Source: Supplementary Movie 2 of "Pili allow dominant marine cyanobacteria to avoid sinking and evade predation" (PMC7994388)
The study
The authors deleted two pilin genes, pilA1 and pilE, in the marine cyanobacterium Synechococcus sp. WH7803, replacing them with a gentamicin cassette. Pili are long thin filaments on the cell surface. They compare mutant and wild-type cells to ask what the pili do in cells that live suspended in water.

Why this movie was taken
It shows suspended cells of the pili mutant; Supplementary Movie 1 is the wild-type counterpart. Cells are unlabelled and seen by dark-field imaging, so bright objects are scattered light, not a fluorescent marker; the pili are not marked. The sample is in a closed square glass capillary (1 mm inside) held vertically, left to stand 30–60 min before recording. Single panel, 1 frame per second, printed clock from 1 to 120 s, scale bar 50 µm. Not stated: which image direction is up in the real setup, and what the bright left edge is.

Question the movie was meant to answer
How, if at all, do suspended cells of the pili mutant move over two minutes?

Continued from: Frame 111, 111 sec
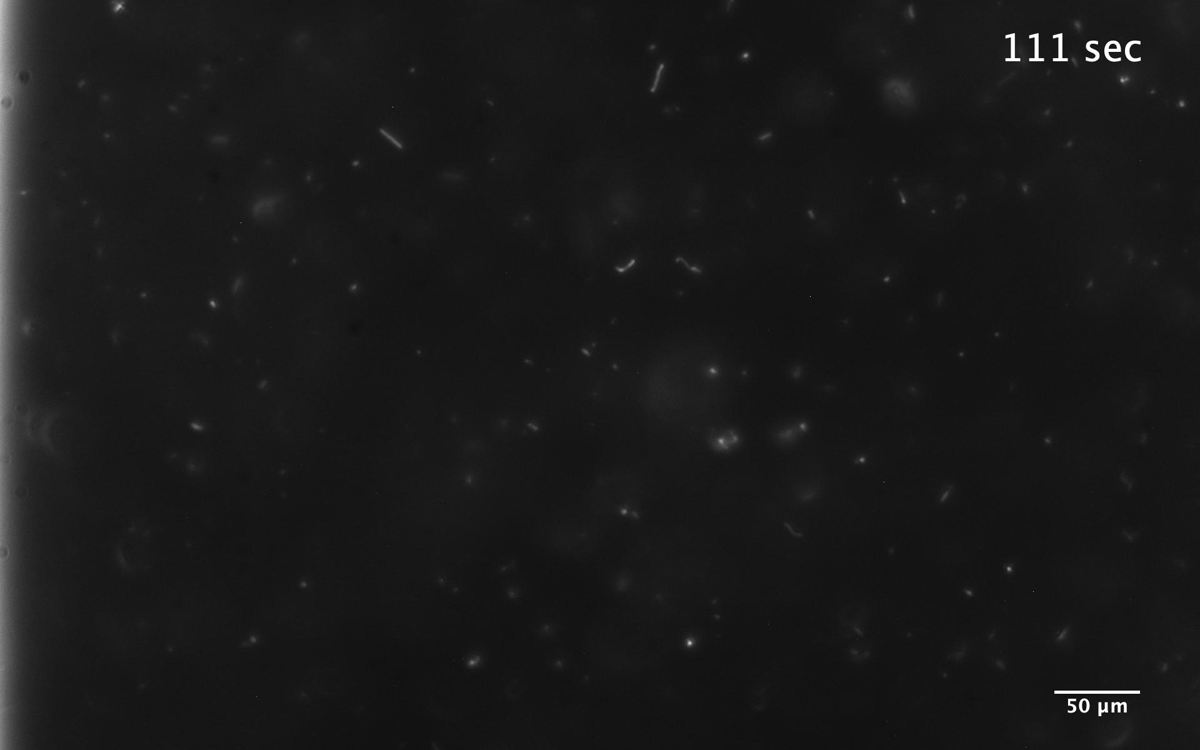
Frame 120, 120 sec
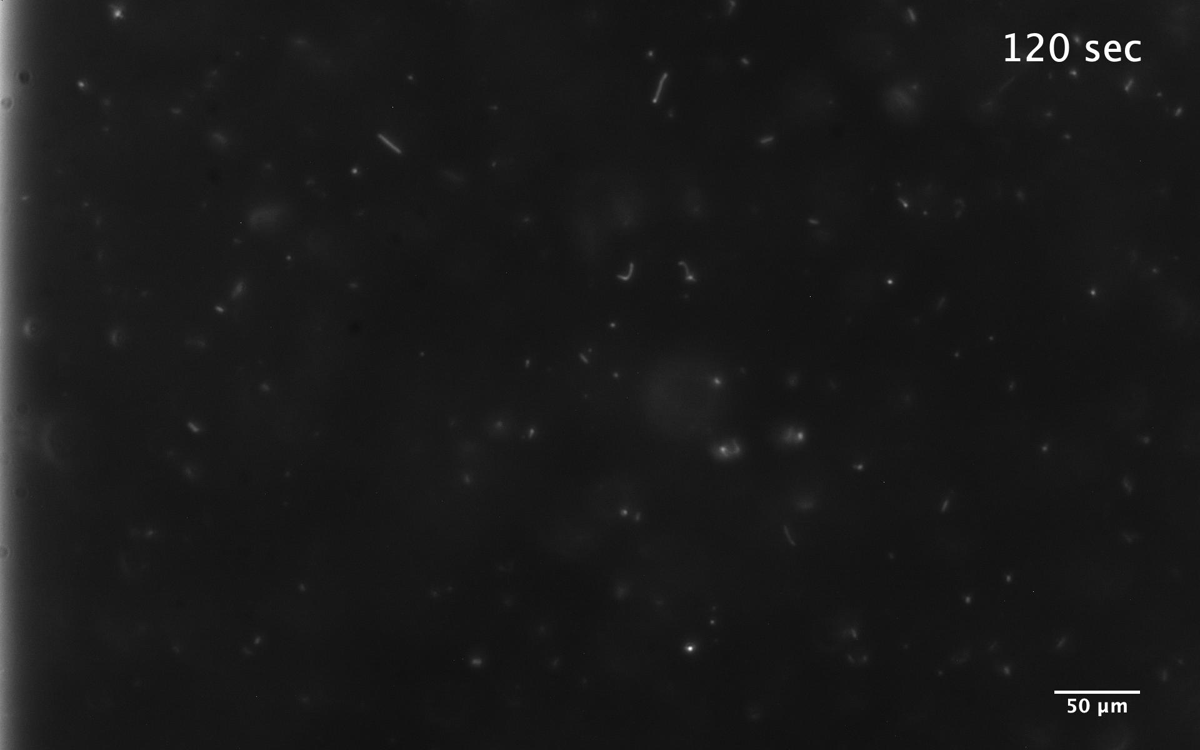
The mutant cells end the recording still drifting the same way, with no swimming run and no clear aggregation. In 9 s the curved body near the top, the curled body and the compact point beside it advance about 5–6 µm, while the long rod, the V and the wavy filament make about 3–4 µm. Compact points range from slightly backward to nearly 6 µm, but about four in five advance, so unbiased Brownian motion alone cannot explain the shift.

Adding the intervals, the long rod has travelled about 47 µm in two minutes. Passive sinking, perhaps with weak flow, remains the likeliest explanation if the image bottom is down. The wild-type movie, with the same framing, shows the same jostling but almost no net movement, so the drift is not a general feature of these suspended cells. Extra drag from pili would be a natural guess, but drag should damp the jostling as well as the sinking.

The V now looks like a rounded J and the wavy filament a hook with the short rod still over its lower end. A short rod brightens, then dims in a steeper position, consistent with passing near end-on.

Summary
Synechococcus sp. WH7803 is a picocyanobacterium with cells about a micrometre across, here lacking the pilins PilA1 and PilE. Without propulsion, three influences could move such cells: gravity, flow in the water and Brownian collisions.

The mutant cells stay dispersed and drift the same way throughout, entering at the top of the frame and leaving at the bottom. From 1 to 120 s the long rod advances about 47 µm and the V-shaped body about 50 µm, near 0.4 µm/s; the wavy filament and the curled body make about 40 µm. Of 144 bodies followed for at least a minute, 95% drift this way, with a median of 0.23 µm/s.

Brownian motion spreads these paths and rotates the bodies, so rods become brilliant points and reopen. Neighbours move at unlike speeds: the curved body near the top slides past a compact point, and a short rod catches up with the wavy filament below it. This argues against a uniform flow or a shifting camera as the whole cause, and a gravity-driven component is plausible if the image bottom is down. No swimming run or clear aggregation appears.

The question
The suspended pili mutants move slowly and, apparently, passively: a steady drift toward the bottom of the frame, mostly 0.1–0.3 µm/s and up to about 0.4–0.5 µm/s, with random jostling and turning. The frames at 1, 29, 71, 97 and 120 s show this, most clearly in the long rod, the V and the curved body near the top, which is fully in view from 29 s.

The wild-type movie gives the contrast. There, 233 bodies tracked the same way have a median of -0.04 µm/s, and only 38% move in the mutant's direction, though they jostle about as strongly. The difference holds for compact bodies alone: about 0.2 µm/s in the mutant against almost none in the wild type. The paper's single-cell tracks agree: the mutant cell descends about 30 µm in two minutes, while the wild-type cell wanders without clear descent. Losing the pilins therefore goes with net sinking-like drift. This is one recording per strain, the true vertical is not stated and flow is not measured; replicates and a complemented mutant would be needed to fix the cause.

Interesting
The wild type drifts far less yet jostles as much. If pili only added drag to each cell, both should fall together, so simple drag does not easily explain the contrast. Pili might instead link cells or material loosely over distance, or the strains might differ in density or in slow currents; these are guesses. Measuring cell density, and repeating with neutrally buoyant beads and an inverted capillary, would separate them.

Some bodies are far longer than one cell and keep their identity while rotating. Such bodies look rarer in the wild-type movie. They could be unseparated chains or elongated cells, perhaps reflecting culture state or a division defect. I am confident they are elongated, but not of the cause. Membrane and DNA staining of wild type and mutant would show septa and frequency. The V, wavy and curled bodies look bent from several angles; projection makes me only moderately sure of bending and unsure of flexing.

Size sorts the speeds only partly. Long bodies usually go farther, but the short rod outpaces the longer wavy filament, ending across its end, where contact and overlap in depth look alike. Compact scatterers advance more than I expect of lone micrometre-sized cells. Their jostling suits bodies nearer 2 µm, perhaps dividing or paired cells, for which sinking alone could nearly reach the observed speed; weak flow may add to it.

